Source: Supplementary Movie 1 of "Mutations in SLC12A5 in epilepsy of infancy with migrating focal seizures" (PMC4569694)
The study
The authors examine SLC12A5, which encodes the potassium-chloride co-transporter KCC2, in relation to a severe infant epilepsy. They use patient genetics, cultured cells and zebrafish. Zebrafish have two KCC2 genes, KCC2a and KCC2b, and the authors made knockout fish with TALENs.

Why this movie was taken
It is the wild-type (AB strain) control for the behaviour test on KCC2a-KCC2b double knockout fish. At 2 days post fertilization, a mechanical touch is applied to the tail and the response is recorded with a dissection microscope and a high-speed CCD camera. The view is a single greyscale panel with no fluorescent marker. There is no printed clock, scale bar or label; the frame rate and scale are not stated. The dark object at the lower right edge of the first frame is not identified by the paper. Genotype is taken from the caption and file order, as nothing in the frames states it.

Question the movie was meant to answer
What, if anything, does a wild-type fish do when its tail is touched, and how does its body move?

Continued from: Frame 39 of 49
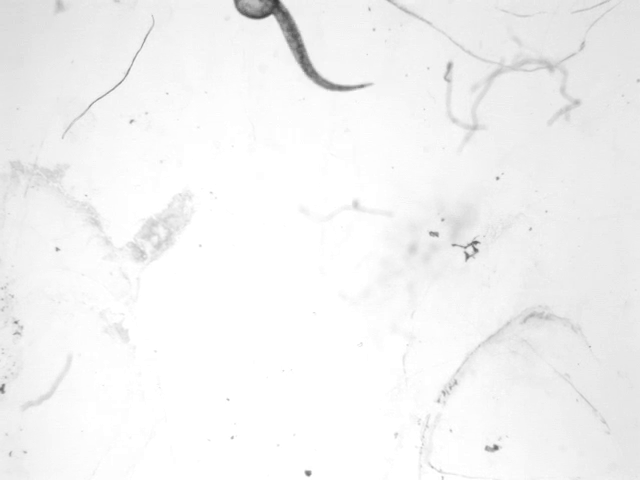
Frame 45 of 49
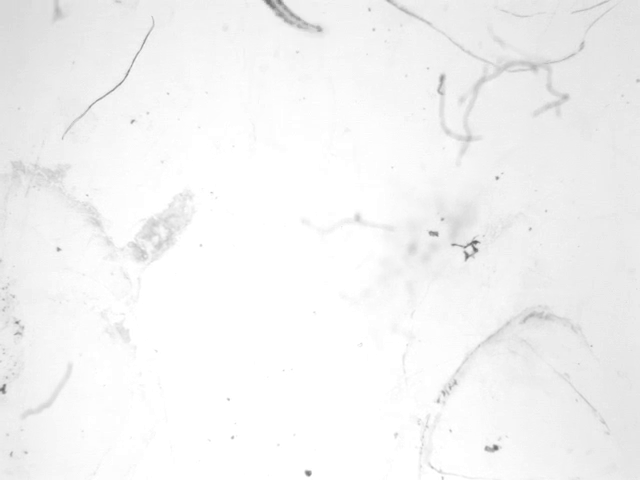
The fish makes about one more swimming cycle and carries itself almost out of the field, so the touch has produced a sustained bout rather than a single flexion. The bend in the rear tail first unwinds and the opposite side shortens, sweeping the tip across. The tail then passes through an S as the yolk leaves view, and the original curve returns. Spinal rhythm circuits are probably still alternating the two sides without further touch, as intact glycinergic inhibition would allow.

Similar curves recur after roughly five frame intervals, which modestly supports the easing suggested at frame 39, although the front trunk is now hidden and the match is loose. The last tail segment shows dark pigment stripes along both edges with a paler core between them, probably the dorsal and ventral melanophore rows seen from the side. The tail has therefore probably rolled, making the final stroke's side less certain. The fish was still travelling when last seen, so the bout's full duration and its ending remain unmeasured.

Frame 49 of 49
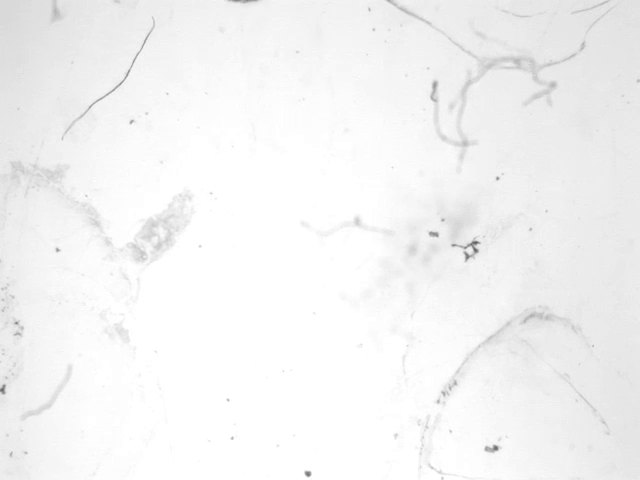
The fish is still moving as it leaves the field, so its swim outlasts the recording. The curved tail segment straightens and shortens at the edge until only the tip remains, then disappears. A dark sliver lying along the edge then appears toward the opposite side from where the tip had pointed. This is probably the outer side of the tail in another sweep, which would mean the spinal rhythm is still driving muscle, but too little of the body shows to assign left or right or rule out a glide or turn.

Across the movie, this wild-type fish answers one tail touch with a strong one-sided bend, then sustained forward swimming with tailward waves and repeated counter-bends. That sequence fits commissural glycinergic inhibition working with the low neuronal chloride KCC2 maintains. It shows competent behaviour without measuring chloride, and whether KCC2 is required rests on comparison with the double knockout.

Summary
Touch-sensitive neurons in the tail skin drive hindbrain and spinal circuits, which contract muscle on one side while commissural glycinergic neurons restrain the other. KCC2 supports that inhibition by keeping neuronal chloride low. This wiring is known from other work; in other zebrafish at 48 hours, blocking glycine receptors turns the tail-touch response into contraction of both sides at once [PMC7438329]. The movie shows only the behaviour. Times are frame numbers, because the frame rate is unknown.

The fish rests while the probe approaches (frames 1-5), and the probe then bends its tail (6-8). By frame 9 the fish throws itself into an active C-bend, which tightens at frame 10 after the probe has withdrawn and opens at 11. Strokes seen strongly foreshortened follow (12-14). From frame 16, bends travel tailward and the fish swims forward. Clear counter-bends begin around frame 18 and repeat through the 20s and 30s without further touch. The fish moves out of view between about frames 39 and 49. One full cycle takes about four to four and a half frame intervals up to frame 33 and nearly five afterwards, so the rhythm probably eases slightly.

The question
The movie answers the behavioural question clearly for this one fish. A wild-type fish touched on the tail makes a strong one-sided bend (frames 9-10), then swims away with bends that run from trunk to tail and alternate between sides (16-39, best at 22-26, where the roll is small). Frames 6-8 are less clear, because the probe itself bends the tail. Side assignment is uncertain at 12-14 and after 45.

Latency, beat rate and speed in real time, and bout duration, remain unanswered. The movie fits working glycinergic inhibition, but it measures neither chloride nor KCC2. Whether KCC2 is needed requires the double knockout.

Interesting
First, the fish ignores the probe's approach and bends actively only after marked tail deformation (5-9). Escape may need strong or summed Rohon-Beard input, or this may simply be conduction delay. Confidence is low. Calibrated touches filmed at a known rate, with calcium imaging of Rohon-Beard and Mauthner cells, could separate these.

Second, the fish starts on its side, rolls during the escape, and swims roughly back-up by frames 22-26. The change is clear; its cause is not. Vestibular righting or passive torque from the heavy yolk could explain it. Filming from two angles, in fish with and without a utricular otolith, would test this.

Third, the fish changes course by roughly 40 degrees between about frames 20 and 30, then holds the new course. The change is clear in the yolk's path; the cause is not. Brief uneven motor drive, or drag on a slightly rolled body, could produce it. The same-sided look of the second bend (12) is weaker evidence for uneven drive, because the visible tail is then about a third shorter than at rest and its side cannot be read. Faster filming from two angles and paired left-right motor nerve recordings would decide.

